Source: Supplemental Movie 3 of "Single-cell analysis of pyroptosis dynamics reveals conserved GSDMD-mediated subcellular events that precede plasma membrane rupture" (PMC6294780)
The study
The authors trigger pyroptosis, a lytic form of regulated cell death driven by inflammatory caspases, in primary mouse bone marrow-derived macrophages and film single cells by live spinning disk confocal microscopy to follow changes in their membranes and organelles.

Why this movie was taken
It follows phosphatidylserine staining and membrane integrity in the same cells. The macrophages (B6 Nlrp1b+, carrying a functional NLRP1b allele) were given Bacillus anthracis lethal toxin (LeTx), which activates the NLRP1b inflammasome; filming began when the toxin was added. Left panel: transmitted light (differential interference contrast). Right panel: fluorescence, maximum intensity projection. Green is Annexin-V-FITC, which binds phosphatidylserine; these images cannot tell the outer from the inner face of the membrane. Red is propidium iodide (PI), a DNA dye kept out by an intact plasma membrane. One frame every 3 min; the printed clock (read as h:min) runs from 00:00 to 03:00. Scale bar 10 µm.

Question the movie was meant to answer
Does Annexin-V staining change in LeTx-treated macrophages, where, and how is its timing related to that of PI staining?

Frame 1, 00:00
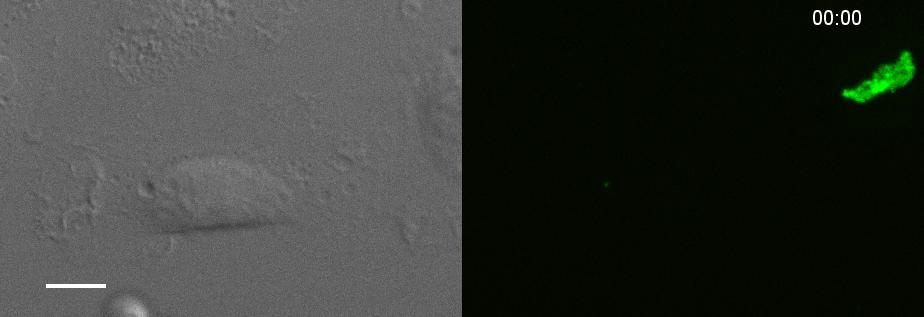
These primary macrophages carry a functional NLRP1b, a cytosolic sensor that lethal toxin switches on. From other work, the toxin's protective antigen delivers lethal factor, a protease, into the cytosol, where it cleaves NLRP1b. The resulting inflammasome activates caspase-1, which cuts gasdermin D so that its N-terminal fragments form plasma membrane pores. A healthy cell keeps phosphatidylserine on the inner leaflet, so Annexin-V has little to bind, and its intact membrane keeps PI from DNA. The experiment asks whether, where and when each barrier fails. Annexin-V could gain access either because lipid scrambles to the outer face or because the protein enters through a ruptured membrane, so its timing against PI matters.

At toxin addition, the central macrophage still looks intact: it is spread and adherent, with a thick cell body, and neither probe stains its body. A granular neighbour above is also unstained. One tiny Annexin-V spot coincides with a small round body at the central cell's margin, probably a vesicle or adherent fragment. Strong, patchy Annexin-V labels material near the cell at the far side of the field, without visible PI. Because this staining is already present at time zero, it probably reflects a previously damaged cell or membrane remnant rather than a toxin response.

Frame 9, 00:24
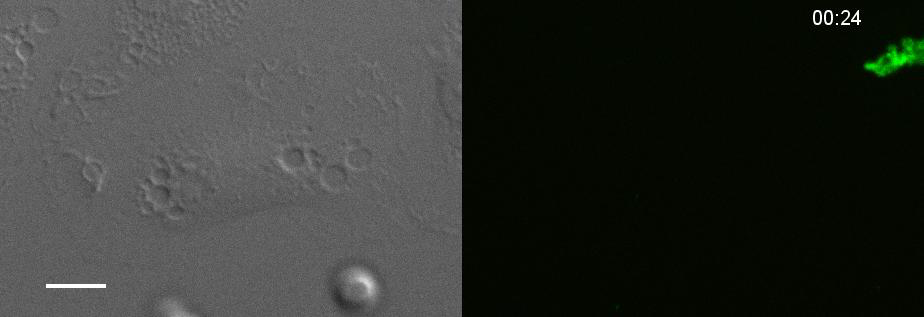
The central macrophage is still alive and busy with its membrane, with no sign yet of either barrier failing. Ruffles rise and collapse along its thin margins within one or two frames, including a broad, ring-like one at 00:21. Clear round vacuoles, the largest about 5 to 6 µm across, appear in the thin margins at both ends from about 00:06 and cluster against the cell body by 00:24. This pattern fits macropinocytosis, in which actin-driven ruffles close around fluid; cultured macrophages do this constitutively (PMC4823870). Toxin-induced vacuolation is an alternative. A mock-treated macrophage in a companion movie ruffles too but builds no vacuoles of this size; they are not conspicuous in other lethal toxin cells of the study either, so ordinary variation between cells could explain the difference.

The cell body excludes PI and binds no detectable Annexin-V, so toxin uptake, lethal factor delivery and NLRP1b activation are probably still under way. The tiny spot at its margin fades, consistent with a passing fragment. The Annexin-V-positive material at the far side persists without PI.

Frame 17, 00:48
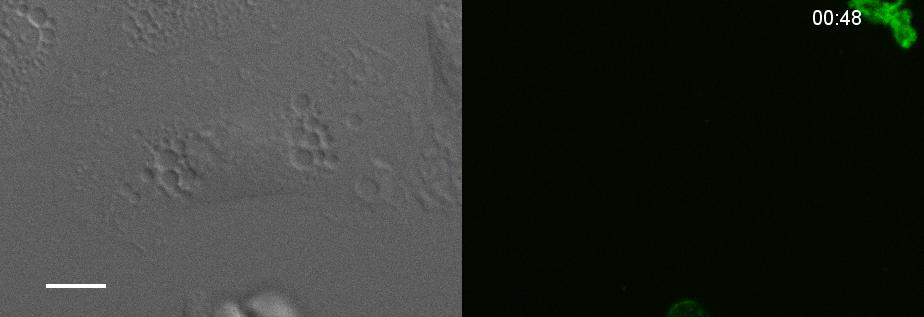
The central macrophage is still in the silent phase, 48 min after toxin: its body binds no detectable Annexin-V and excludes PI, so neither barrier has measurably failed. Its actin cortex keeps working, though unevenly: ruffles rise and collapse at both ends until about 00:39, then stay vigorous at the end away from the nucleus and become faint at the nuclear end. A large vacuole near one margin at 00:33 lies against the perinuclear cluster by 00:39, and by 00:48 both clusters hold several tightly packed vacuoles. This inward gathering strengthens the macropinocytosis reading. Neighbours are vacuolated too, though toxin could still contribute. NLRP1b and caspase-1 activity are invisible here, so any signalling is not yet expressed as membrane damage.

At 00:48 a faint Annexin-V rim appears on a rounded body below the cell, without PI. That body has been shifting position, so newly accessible phosphatidylserine cannot be separated from its movement into view. The bright Annexin-V-positive material shifts and folds between 00:36 and 00:39, still PI-negative, as expected of a loosely held remnant, perhaps pulled by a neighbour.

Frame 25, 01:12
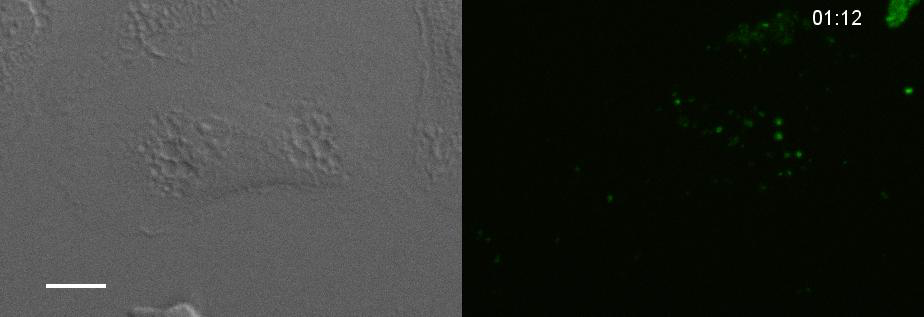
The central macrophage now leaves its silent phase: phosphatidylserine becomes accessible to Annexin-V at scattered sites while the membrane still excludes PI. A few faint spots at 01:09 become dozens by 01:12, mostly from the middle of the cell to the vacuole cluster away from the nucleus. A patch also appears on a thin area beside the neighbour above, probably this cell's own margin, and the outlying spots may be on thin margins or shed vesicles.

PI is far smaller than Annexin-V, so a rupture admitting Annexin-V should admit PI too. Local scrambling to the outer face is therefore more likely, perhaps driven by calcium entering through early gasdermin D pores too few to give visible PI. Some spots could instead be vacuoles that enclosed Annexin-V with the medium. The probes alone cannot prove either.

Ruffles are sparser at both ends by 01:12, but a small fold still forms at the margin, so cortical actin is not shut off. The vacuoles have become smaller, which macropinosome maturation could explain as well as early damage.

The rounded body below brightened strongly from 00:48 to 01:03, PI-negative, supporting a real gain in accessible phosphatidylserine; by 01:12 its signal has left the field.

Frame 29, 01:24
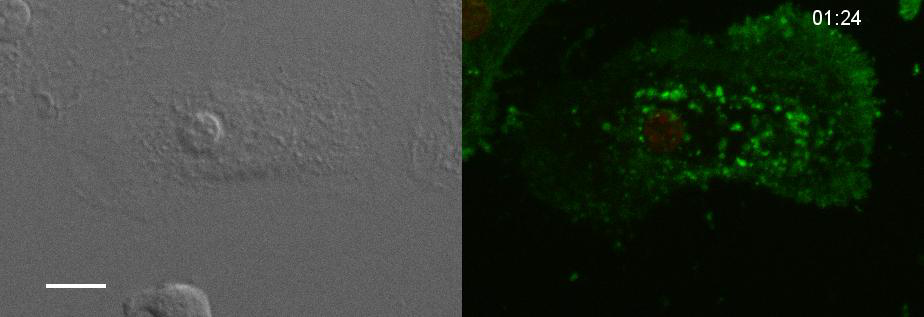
The central macrophage now loses membrane integrity, about 10 min after phosphatidylserine first became accessible. From 01:12 to 01:18 its Annexin-V spots roughly double in number and brighten, a few looking ring-like, while PI stays out, so focal exposure clearly comes first. A long, shifting fold runs along the margin at the nuclear end at 01:15 to 01:18, so the cell edge still moves, probably by actin, during this PI-negative phase. At 01:21 faint nuclear PI and diffuse Annexin-V across the thin spread margins appear together, and both strengthen by 01:24. A faint marginal patch at 01:18 hints that diffuse labelling starts slightly before detectable PI. Annexin-V may be reaching the inner leaflet and internal membranes through damage; further scrambling remains possible.

Within the single interval from 01:18 to 01:21 the vacuole clusters collapse and the rounded nucleus becomes prominent as the cell body flattens, probably because cytosol escapes through gasdermin D pores or tears. The spread footprint remains, so this is not apoptotic shrinkage.

A vacuolated neighbour permeabilises at nearly the same time. Its visible part shows weak diffuse Annexin-V with only a trace of nuclear PI at 01:18, then clear signals for both at 01:21, without an earlier spotted phase; most of that cell is outside the field.

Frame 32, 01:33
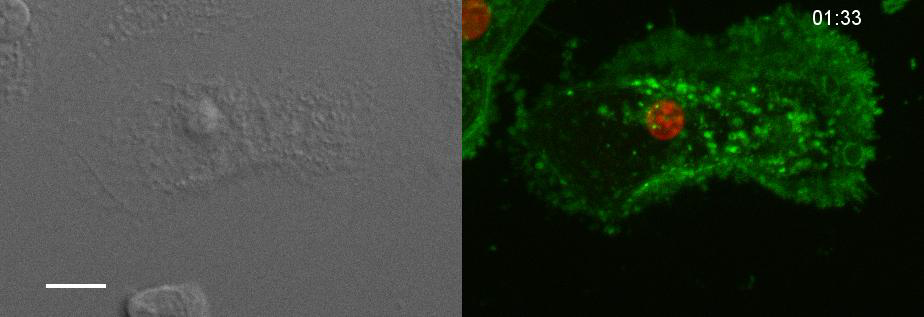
The central macrophage is now a permeabilised corpse still attached to its substrate. Nuclear PI climbs steeply from 01:24 to 01:30, then more slowly, suggesting that dye entry is approaching saturation of accessible nucleic acid. The nucleus stays round and unfragmented, with brighter internal foci, probably compact chromatin or RNA-rich nucleoli. This is unlike the breakup typical of late apoptosis.

Annexin-V labelling strengthens on the thin margins and reaches the far end of the cell, outlining nearly the whole footprint, while the concave edge becomes a bright band; it is still rising at 01:33. Most early spots persist in place within this wider staining. With PI inside, Annexin-V is probably reaching inner-leaflet and organelle phosphatidylserine too. The cytoplasm looks granular, consistent with lost cytosol. The nuclear outline softens at 01:30 to 01:33 while the cytoplasmic granules stay crisp, so the nucleus has probably changed height relative to the focal plane; this alone does not show lost content.

The neighbour's nuclear PI also rises. A rounded cell at the lower edge still changes shape and shows neither probe, so the cells do not die in synchrony.

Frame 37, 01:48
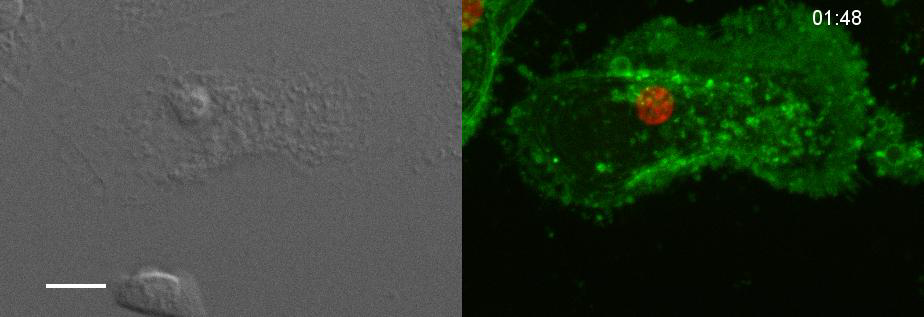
The central macrophage has settled into the state of a leaky but largely intact corpse. Its nuclear PI shows no further clear rise, consistent with saturation, while Annexin-V over the footprint gains a further sixth or so and then slows, as expected of a larger probe still reaching internal membranes. The nucleus stays round, with discrete bright foci, regains its sharp outline, and settles within about 1 µm relative to the cell outline once the whole-field shift is discounted. The footprint stays spread, so adhesions and residual cytoskeleton probably still hold the membrane to the substrate.

An Annexin-V-positive ring about 3 µm across emerges near the nucleus at 01:36 and persists, with a pale interior and no visible PI. It is probably a membrane bleb or swollen organelle; a projection cannot tell which. Small spots in the emptied cytoplasm change position, probably drifting loosely.

A neighbour's membrane is now affected. A spread lobe beyond the far margin, where a vacuolated area lay earlier, gains diffuse Annexin-V from 01:36 and brightens until about 01:45, outlining two vacuole-like rings. PI stays undetected there, but no nucleus of the lobe is in view, so its integrity is unknown. The cell at the lower edge keeps changing shape and excludes both probes, remaining viable well after its neighbours lysed.

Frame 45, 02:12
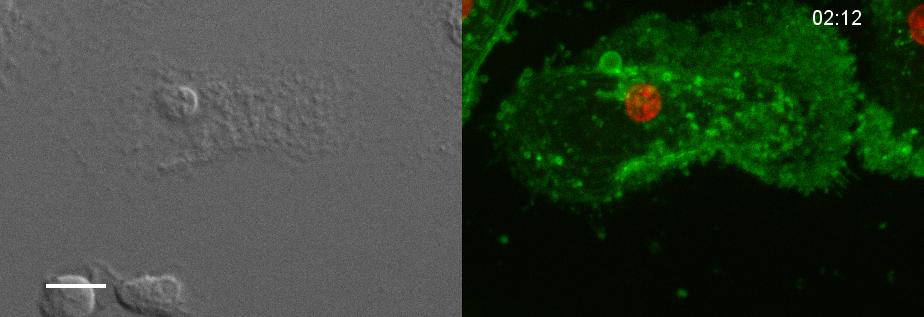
Another adherent macrophage now permeabilises, at the far side of the field and about 30 min after the central one. The edge of its nucleus is in view with almost no PI at 01:48; PI is clear by 01:54 and levels off by about 02:03. Diffuse Annexin-V over its visible part rises alongside, and scattered Annexin-V spots lie over that area by 01:51, before clear PI. The brighter Annexin-V-positive lobe beside it was labelled at least 12 min earlier. If the lobe is this cell's own margin, phosphatidylserine was again accessible before PI entry; a separate cell is equally possible because most of it is out of view.

The central macrophage stays a stable, leaky corpse. Its nucleus remains round with discrete PI-positive foci, and its spread footprint persists nearly an hour after permeabilisation. Annexin-V marks the whole outline without clear further gain, consistent with accessible phosphatidylserine being near saturation. The ring near the nucleus stays in place, perhaps filling slightly. Bright Annexin-V particles wander several micrometres over the emptied part of the cell, reversing direction, which suggests passive drift inside or above the corpse.

The cell at the lower edge is still alive: it extends and withdraws a protrusion, then by 02:12 a rounded cell lies beside it, apparently joined by a thin process. Neither shows detectable Annexin-V or PI.

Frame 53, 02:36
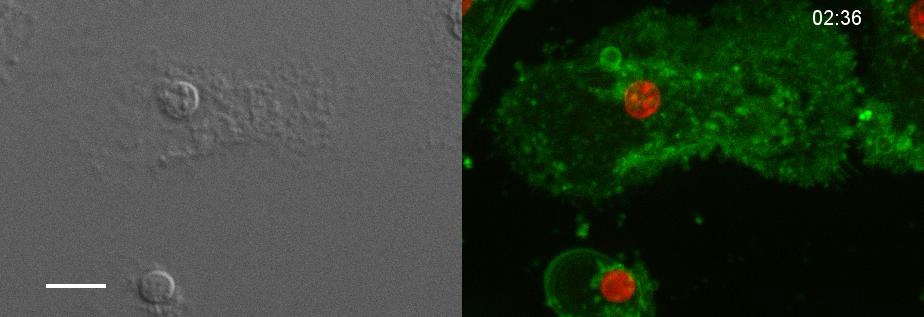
The cell at the lower edge now lyses, more than two hours after toxin and almost an hour after the central macrophage. At 02:15 this granular cell has lost its cytoplasmic relief, leaving a prominent round nucleus with faint PI, which becomes strong by 02:21. Annexin-V is barely detectable when PI appears and strengthens afterwards around the nucleus, so this cell shows no early focal phase. Either exposure fits within one 3 min interval, or it was missed because the cell lies partly outside the field.

About 15 min after permeabilisation, a membrane fold beside the nucleus, still angular at 02:30, becomes a balloon about 12 µm across by 02:33. Its Annexin-V-positive rim and clear interior suggest a fluid-filled bleb, probably swollen osmotically by macromolecules too large to leave through gasdermin D pores. From other work, ballooning dominates when NINJ1-driven plasma membrane rupture is blocked (PMC9754625), so this membrane may have leaked without tearing fully open.

Its unstained companion leaves view by 02:24, fate unknown. The central corpse keeps its footprint, ring and unfragmented nucleus. Its Annexin-V dims by about 15% while nuclear PI holds steady; other corpses dim too, so photobleaching or slow loss of probe is likelier than phosphatidylserine becoming hidden again.

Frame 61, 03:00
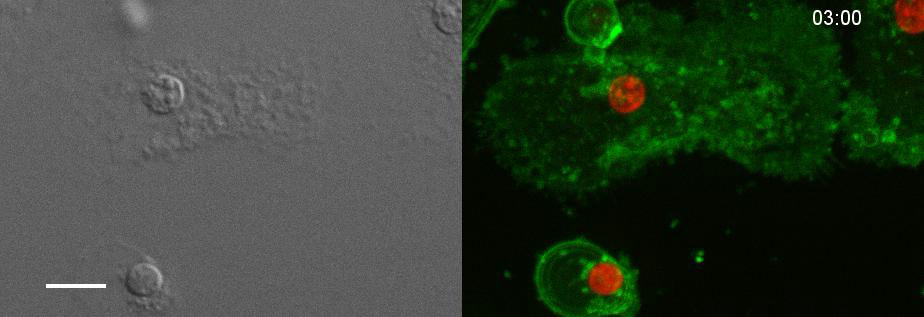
The adherent macrophages have reached the end state of lysis: stable, leaky corpses with little further change. The central one keeps its spread footprint and round, unfragmented PI-positive nucleus more than 90 min after permeabilising. The ring near its nucleus stays round and in the same place until a floating body drifts over its edge at 02:57 and 03:00, so it is a durable, tethered, membrane-bound compartment rather than debris in transit.

The cell at the lower edge changes more slowly than before. Its balloon expands little, but its Annexin-V rim strengthens and inner arcs appear, probably from continued probe binding and folded or nested membranes. This gain occurs while the central corpse stays dimmer than at its peak, so labelling is still progressing in the younger corpse.

Annexin-V-positive bodies drift in, out of focus in transmitted light, so some dead material is detached. One beyond the far margin at 02:42 and over the central cell's margin at 02:45, probably the same body, has a PI-positive nucleus and a balloon; another, seen from 02:51, has a bright membrane cap and only faint PI. Whether the two are the same is unclear.

Overall, the central cell shows focal phosphatidylserine accessibility about 10 min before visible PI entry, then whole-cell labelling with lysis; the later lower-edge cell does not clearly resolve that order.

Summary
Lethal toxin activates NLRP1b; from other work, caspase-1 then frees gasdermin D fragments that form plasma membrane pores. None of these steps is labelled here; the movie shows their likely consequences. For about 66 min the central macrophage ruffles and gathers vacuoles, binding no detectable Annexin-V on its body and excluding PI. Annexin-V spots appear at 01:09 and become dozens by 01:12; ruffles are sparser by then, but the margin still folds at 01:15 to 01:18. At 01:21 nuclear PI and diffuse Annexin-V appear together; the vacuoles collapse and the cell body flattens, probably losing cytosol, and Annexin-V marks nearly the whole footprint by 01:33. Nuclear PI then levels off. The corpse stays spread to 03:00 with a round, unfragmented nucleus, unlike typical apoptosis. One neighbour permeabilises almost simultaneously, another at the far side between 01:48 and 01:54, and a rounded cell at the lower edge only at 02:15, which then balloons. Activation or pore damage therefore probably reaches threshold at different times in different cells.

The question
Yes, Annexin-V staining changes. In the central macrophage it begins as scattered spots at 01:09 to 01:12, mainly from mid-cell to one vacuole cluster and at a margin, about 10 min before PI is detectable at 01:21. Diffuse labelling of thin margins is hinted at by 01:18, accompanies PI at 01:21 and covers nearly the whole cell by 01:33. The timing is clear for this cell, but the answer is partial overall. The neighbour dying at 01:18 to 01:21 gains diffuse Annexin-V and PI together; the far-side neighbour may show Annexin-V first, if the lobe labelled from 01:36 belongs to it; the cell lysing at 02:15 shows barely any Annexin-V when PI appears. All three are only partly in view. Focal exposure before rupture is likely, but the images cannot separate outer from inner leaflet. In the study's companion movie a mock-treated macrophage stays essentially negative for both probes for 3 h, so imaging in the probes alone does not cause the change; inflammasome-deficient cells are not shown here.

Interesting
1. Annexin-V spots arise while PI is excluded and the cell margin still moves, and vacuoles collapse only with PI entry. Early calcium flux through sparse pores could scramble lipid before the cortex fails; alternatively, some spots may be vacuoles that took up Annexin-V. The timing is fairly clear in one cell; the cause is a guess. Image calcium, F-actin and a fluid-phase tracer with PI, with and without gasdermin D or extracellular calcium.

2. The late-dying rounded cell grows a balloon about 12 µm across between 02:30 and 02:33, some 15 min after PI entry, while the central cell stays flat with only a small ring. Poor adhesion alone is unlikely to explain this, because a spread, adherent lethal toxin cell in a companion movie also balloons. The extent of NINJ1-driven rupture is a candidate, since macrophages lacking NINJ1 balloon prominently in pyroptosis (PMC9754625). The ballooning is clear; the explanation is tentative. Compare NINJ1-deficient cells on patterned adhesive areas, with osmotic protectants of graded size.

3. A rounded body gains Annexin-V from 00:48 to 01:03 without PI, before the central cell's spots appear. It could be a dying cell in a long pre-lytic state or an anucleate fragment. I am unsure, because it moves and leaves the field. Track such bodies with a live DNA dye and a caspase-1 reporter.

